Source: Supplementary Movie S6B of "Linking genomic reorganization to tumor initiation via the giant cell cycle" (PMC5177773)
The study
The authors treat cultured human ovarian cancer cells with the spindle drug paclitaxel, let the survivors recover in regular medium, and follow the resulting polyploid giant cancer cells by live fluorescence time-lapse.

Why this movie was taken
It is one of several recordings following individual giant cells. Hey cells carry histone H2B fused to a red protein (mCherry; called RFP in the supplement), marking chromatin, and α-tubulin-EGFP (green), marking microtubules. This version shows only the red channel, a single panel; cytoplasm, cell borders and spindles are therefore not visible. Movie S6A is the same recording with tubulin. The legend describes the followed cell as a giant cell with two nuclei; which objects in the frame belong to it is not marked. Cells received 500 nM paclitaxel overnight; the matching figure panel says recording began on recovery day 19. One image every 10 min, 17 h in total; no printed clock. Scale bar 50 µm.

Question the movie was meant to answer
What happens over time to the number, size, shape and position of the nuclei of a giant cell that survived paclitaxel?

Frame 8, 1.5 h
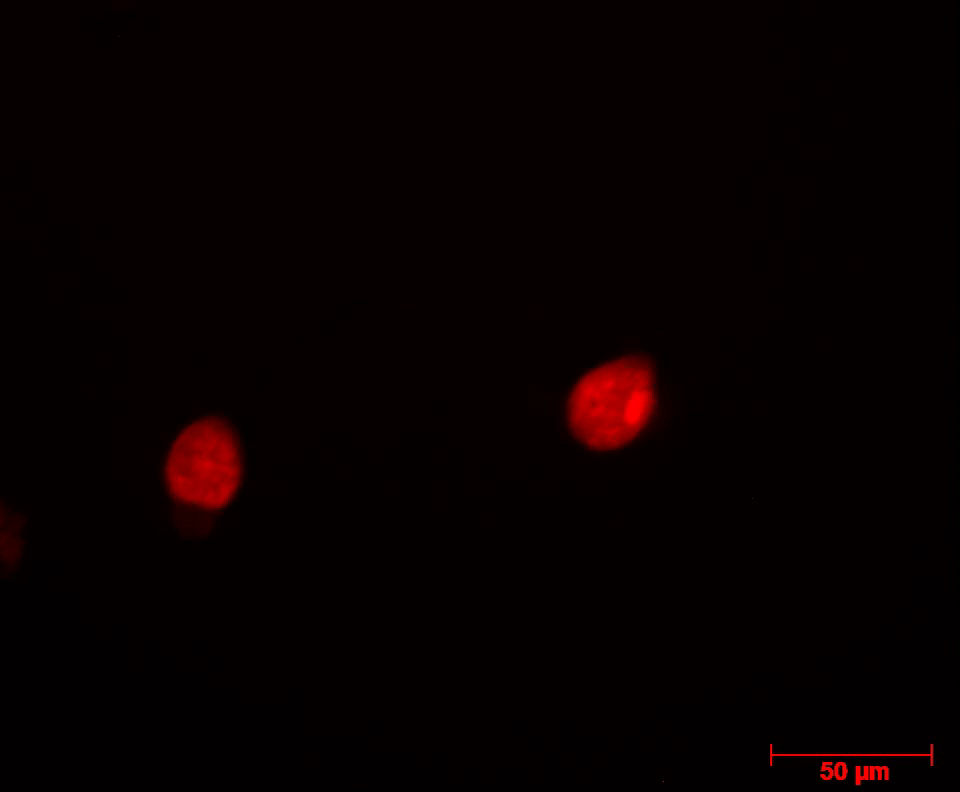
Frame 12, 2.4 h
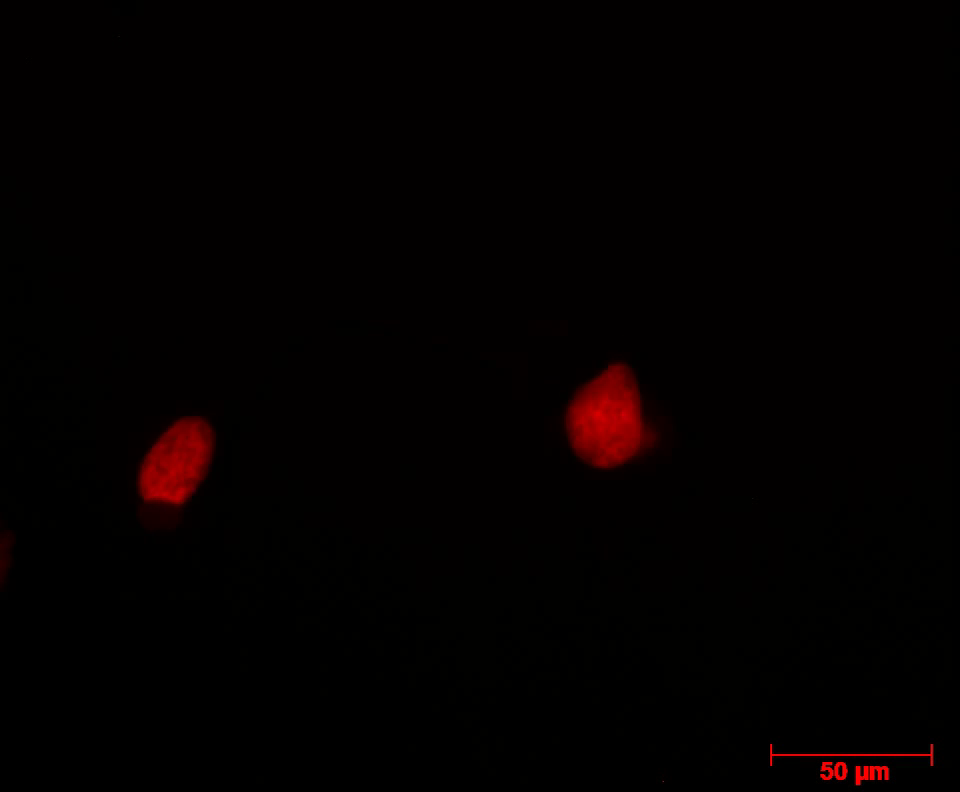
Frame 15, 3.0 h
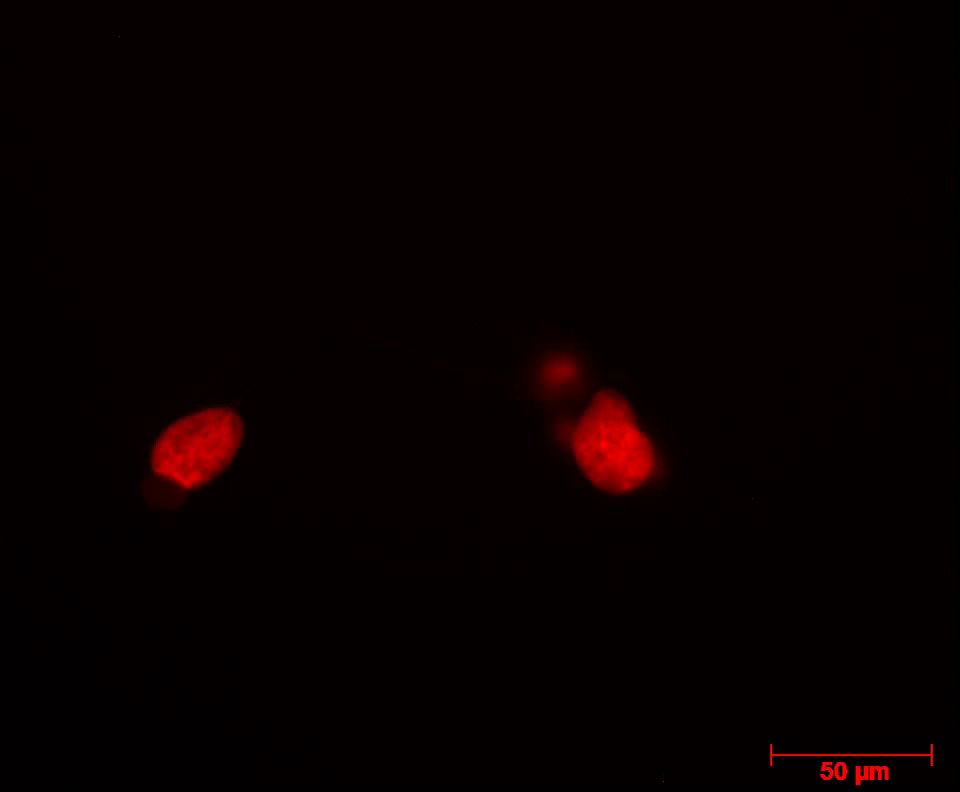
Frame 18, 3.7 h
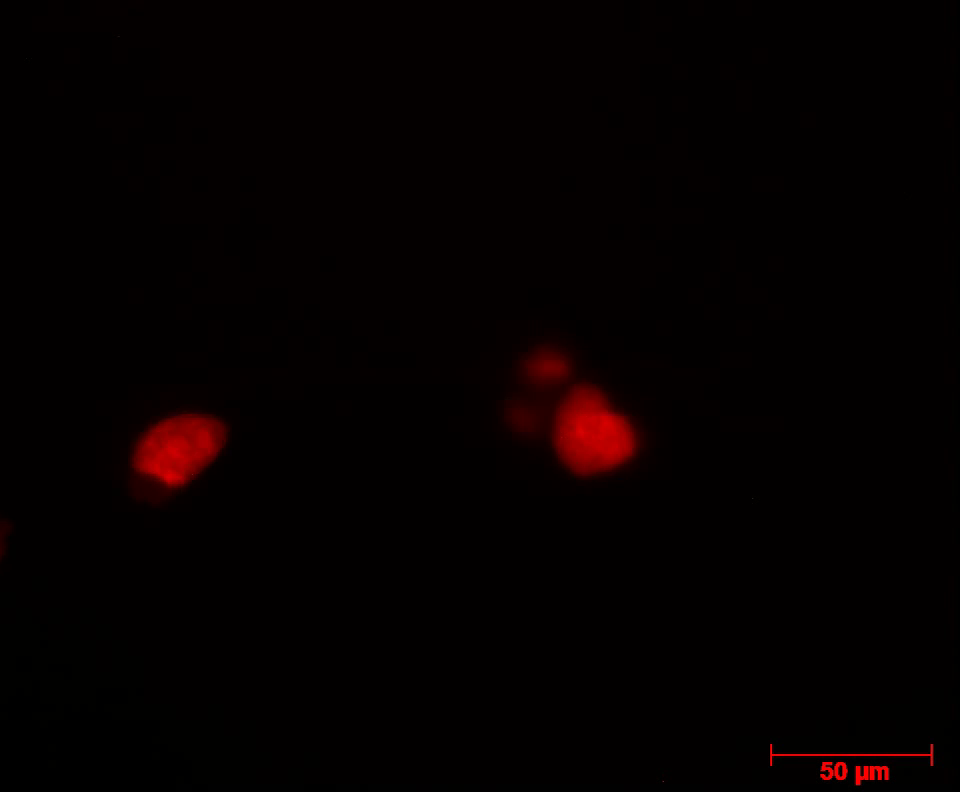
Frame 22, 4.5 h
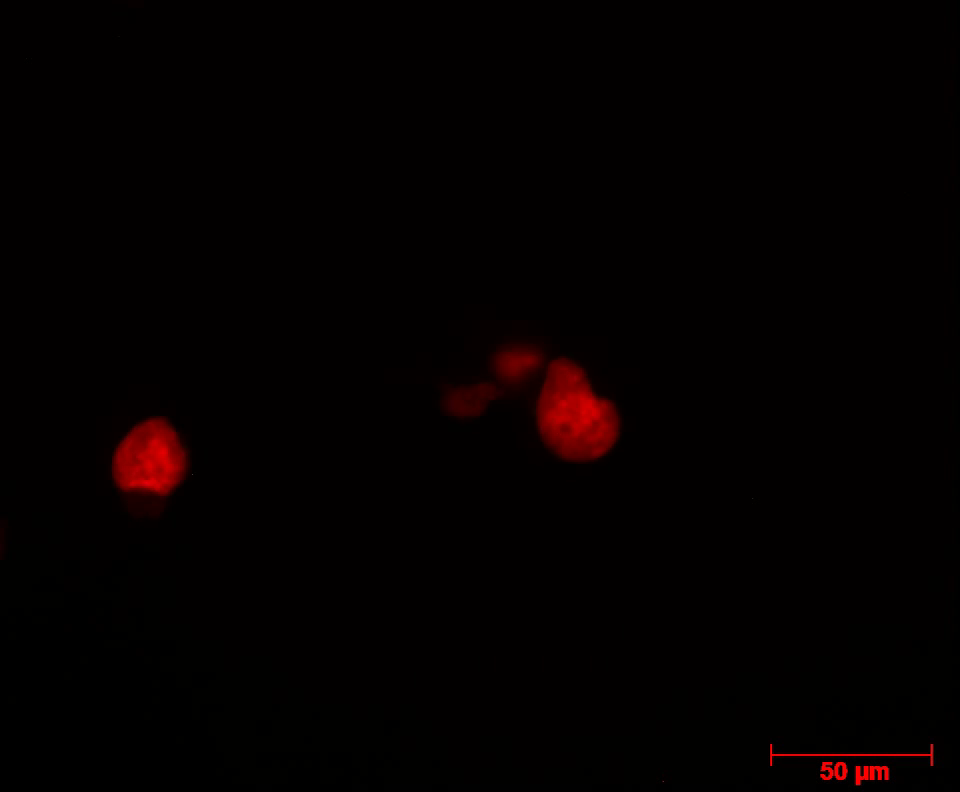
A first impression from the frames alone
Small chromatin bodies appear one after another at one side of the same giant nucleus. Seen: at least three small chromatin bodies come into view beside this nucleus. The first is the dense rod and later the rounded bright mass (from 0.2-0.4 h). The second is a haze (about 6.9 h) that sharpens to a compact body by 8.8 h and moves off by 12.5 h. The third is a new haze at the vacated flank from about 13.6-14.4 h to the last note. The distant giant has no such series, only one constant companion. Known: some groups propose that giant cells bud small nuclei, while small cells can also ride over or under a spread giant. Inference: a repeated source at one site is either serial release or a favoured site for small cells to adhere and emerge. No frame shows a piece detaching from the giant nucleus, so budding stays unproven.

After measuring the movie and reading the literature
Small nuclei emerge in turn beside giant nucleus
In one recording of one paclitaxel-surviving cancer cell, small nuclei appear one after another beside a giant nucleus; the two later ones come into focus from another height and end up in cytoplasm much poorer in tubulin, which fits separate small cells somewhat better than buds, but their origin is not shown.

Small chromatin bodies do appear one after another beside one giant nucleus, in one recording. A dense rod at the lower right edge (frames 2-8) becomes two bright masses (9-11), then a ball at the upper left with hazes on both flanks (13-17), and later a cluster of dim nuclei. A second body is a blur above the nucleus from frames 30-32, sharp by 42, and moved off by 58-60. A third blur forms from 62-64, sharpens at 81 and is clear by 88-102.

The single-site claim holds for two of three appearances. The rod lies at 320-330 degrees and the first ball at 110-130; bodies two and three leave at 95-115 and 75-100, near the brightest tubulin spot. The reader's hours are stretched; 10 min per frame fits.

The origin is untested. There is no membrane marker, z-stack or photoconversion; no frame shows a cell arriving or a piece detaching; no spindle is resolved at the rod. Within those limits, bodies two and three fit separate cells somewhat better. Both are blurred while the giant is sharp, so they lie at another height. Both have several-fold less red than the giant and, once clear, 6-10 times less tubulin, near a bystander's level. In another recording, one unrelated dim nucleus passes along a giant's arm. The rod's sequence resembles a division, with similarly shaped plates in untreated cells, which is inference.

Several measurements go the other way. The first ball was nearly as bright as the giant (86-125 against 135-156). Summed red of both later bodies rises up to about 1.5-fold as they sharpen, so growth is not excluded. Low tubulin also marks the authors' buds in S5 and S3A, whose red starts closer to the mother's; low tubulin may therefore belong to true daughters. Leaving at the tubulin-rich side is not expected of chance overlap. I put separate cells at about 60%, including cells held inside, and budding at about 25%.

The paper already reports sequential budding of multiple daughters from this cell; bodies two and three are not arrowed. Published work shows taxol-driven entry of mitotic cells into neighbours, and both chromatin extrusion and entosis in giant-cell organoids. What remains new is a caution about two bodies in one movie: it does not by itself show detachment from the nucleus. Photoconverted histone with a membrane marker would decide.

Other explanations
1. Serial amitotic budding (authors' reading), about 25%. For: rod first seen at the nuclear edge; no arrival seen; wave-1 ball nearly as bright as the giant; S5 body rises from a nuclear tip at f18-22; S5 and S3A bodies start closer in red to the mother (51 against 92; 64-84 against 79); Fig 4 shows chromatin threads in other, fixed cells. Against: no thread or neck seen to bodies 2 and 3 (0 of 2); they appear at another height, with low red and tubulin. 
2. Release of internalised cells, about 15-20%, counted inside the 60%. For: taxol promotes mitotic entosis in other cell lines. Against: no vacuole or membrane visible; untested here. 
3. Bodies 2 and 3 are delayed wave-1 pieces sliding round the giant, about 10%; could overlap with either origin. For: right-flank haze f11-19 and left-flank haze f25-28 precede the top haze at f30. Against: not traceable through f28-30. 
4. Focus or compression artefact, <5%: the bodies persist as discrete objects in S6A and S6B.

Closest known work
Nearest: PMC5177773 (source, opened, passages): same recording, serial release already reported. Left as new: only the focus, brightness and tubulin check of 2 bodies and their shared site, which weaken the movie as proof of budding. 
PMC9957731 (opened, passages): with a membrane marker, shows a chromatin hot spot extruded from a giant nucleus and entosis into PGCC structures; organoids. 
PMC5505699 (opened, passages): taxol drives entry of mitotic cells into neighbours; other cell lines, entry rather than serial exit. 
PMC8334289 (opened, passages): irradiated giants yield small cells, origin stated as budding or division. 
PMC9632905 (listing only): senescent tumour cells engulf cells after chemotherapy.

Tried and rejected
Summed red of the giant before and after exits: overlap and budding both lower it. Gradient sharpness of bodies: many values spoiled by mask edges (about 1), so area and peak used. Constant summed red of bodies as proof they did not grow: withdrawn, since values rise up to about 1.5x. Rod size against S1 plates: scale-bar detection failed, only shape compared. Tracing bodies 2 and 3 back before f30 and f62: not possible in widefield. One flank for all three: rejected by the angle map.

